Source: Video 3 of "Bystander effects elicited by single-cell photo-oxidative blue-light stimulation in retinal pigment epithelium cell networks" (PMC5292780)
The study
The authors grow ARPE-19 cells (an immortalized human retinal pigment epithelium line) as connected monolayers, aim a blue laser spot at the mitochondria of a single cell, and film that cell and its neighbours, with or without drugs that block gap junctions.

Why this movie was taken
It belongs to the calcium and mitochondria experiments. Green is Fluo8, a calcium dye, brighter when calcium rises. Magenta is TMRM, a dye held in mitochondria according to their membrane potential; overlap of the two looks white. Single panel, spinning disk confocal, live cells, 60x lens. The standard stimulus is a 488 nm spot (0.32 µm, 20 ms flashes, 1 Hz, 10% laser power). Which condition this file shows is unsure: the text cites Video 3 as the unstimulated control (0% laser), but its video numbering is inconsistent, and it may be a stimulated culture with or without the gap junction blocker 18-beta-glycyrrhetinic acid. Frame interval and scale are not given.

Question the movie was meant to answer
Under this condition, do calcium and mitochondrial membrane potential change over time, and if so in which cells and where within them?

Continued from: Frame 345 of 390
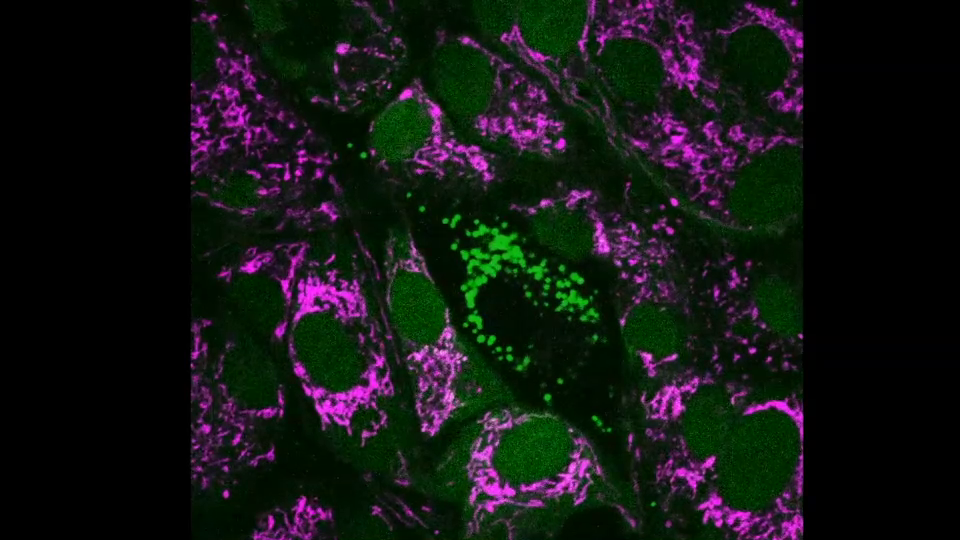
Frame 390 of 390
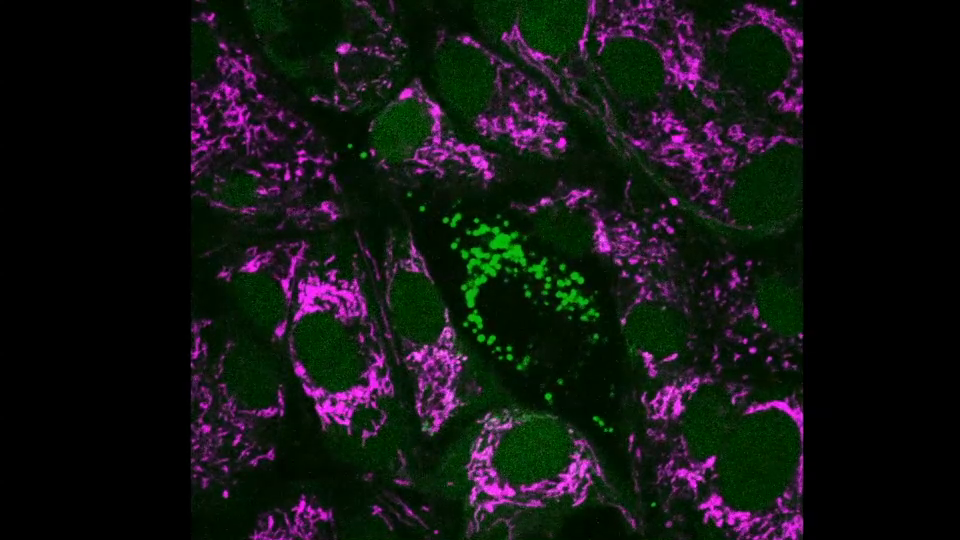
The narrow neighbour completes most of its cytosolic recovery, and the marked cell shows none by the movie's end. The neighbour's nuclear and cytosolic Fluo8 falls close to its starting level. Its mitochondria dim in parallel but still carry clear Fluo8 overlap, with TMRM in a connected network. The cytosol thus recovers ahead of the matrix, probably because ER and plasma-membrane pumps act faster than matrix efflux, unless dye trapped in the matrix keeps it bright.

The cell beneath also lowers its nuclear calcium, but its mitochondrial tubule facing the marked cell ends with little TMRM and persistent Fluo8. This looks like a local depolarization beside the injury, in a cell whose other mitochondria keep TMRM. A small shift out of focus could contribute, although the tubule stays visible in Fluo8. Two cells that fired near frames 316-326 rise again, the first near frame 352.

The marked cell's rounded bodies still retain Fluo8 without TMRM and never rejoin or repolarize, consistent with irreversible failure, although death itself is not shown. Severe one-cell damage makes an unstimulated control unlikely. Neighbours had calcium changes but no cell-wide lasting depolarization; without a matched blocker comparison, the movie cannot establish whether gap junctions carried the signal.

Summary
In this ARPE-19 monolayer, respiration keeps mitochondria polarized (TMRM-loaded) while pumps hold cytosolic calcium low. The marked cell, probably the laser target, loses TMRM in one group of mitochondria away from the mark as its nuclear and cytosolic Fluo8 rises from about frame 30, peaking at 42-46. That group never becomes bright in Fluo8. As the cytosolic signal fades, the still-polarized mitochondria gain Fluo8 (frames 60-91), probably through the uniporter. Near the mark they brighten in TMRM to about frames 124-134, then fail too: the network rounds into separate bodies (173-186), keeps about a third of its peak TMRM at 255 and very little by 303, and shows no recovery through 390.

Neighbours respond with staggered, often repeated transients from about frame 66 and slow sustained rises, a pattern compatible with IP3 or ATP signalling but also with spontaneous firing. The narrow adjoining cell climbs from about frame 100 to a peak near 265 and gains mitochondrial Fluo8 by 247-255. Its cytosol largely recovers by 390, without evident loss of potential but with its mitochondria still partly loaded. The cell beneath loses TMRM in a tubule facing the injury (270-390). The captions read 1, 3 and 1 minute but are evenly spaced, about 69 frames apart, so they probably mark successive minutes with wording errors.

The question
Yes, both signals change. In the marked cell, local TMRM loss and the calcium rise begin together (about 26-36), away from the mark; calcium then appears in polarized mitochondria (60-91), and potential falls throughout later (145-303). Several neighbours show repeated nuclear calcium transients (66-326), and two adjoining cells show mitochondrial Fluo8 gain. No neighbour depolarizes as a whole, but one shows local loss beside the injury.

The condition and cause are only partly answered. Severe, one-cell damage makes a 0% laser control unlikely. In another two-dye movie from this study (Video 4), the marked cell fails similarly while neighbours stay almost quiet for the first few captioned minutes and fire only briefly later. Active neighbours here therefore fit stimulation without blocker, but neither file's condition is confirmed. Even blocker data would need care: in endothelium 18-beta-glycyrrhetinic acid inhibits IP3-evoked release and depolarizes mitochondria [PMC9328419]. Fluo8 and TMRM are uncalibrated, and late Fluo8 may be trapped dye.

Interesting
1. The marked cell's nucleus and cytosol become darker than resting neighbours while depolarized mitochondria retain Fluo8 (from about frame 91, strongest 206-390). Plasma-membrane leak with an intact inner membrane could explain this (moderate confidence), but export or bleaching could too. Propidium iodide, a calcium-insensitive cytosolic dye and a matrix-targeted calcium sensor would separate them.

2. Depolarization starts away from the mark, together with the first calcium rise, whereas in Video 4 it starts beside the mark (confident in the place, unsure of cause). The mark may misplace the spot, or distant mitochondria may be more vulnerable. Survivors near the mark brighten in TMRM first (72-134), by dye redistribution, hyperpolarization or unquenching. Moving the spot while imaging oxidants, with a low TMRM dose and with and without cyclosporin A or uniporter knockdown, could test this.

3. Neighbours diverge. The narrow cell clears its cytosol faster than its mitochondria while keeping TMRM (303-390), whereas one tubule of the cell beneath, facing the injury, keeps Fluo8 and loses TMRM (270-390; moderate confidence, as focus could contribute). Matrix calcium sensors with NCLX inhibition, and z-stacks at the border, would test whether slow efflux and local injury explain these fates.

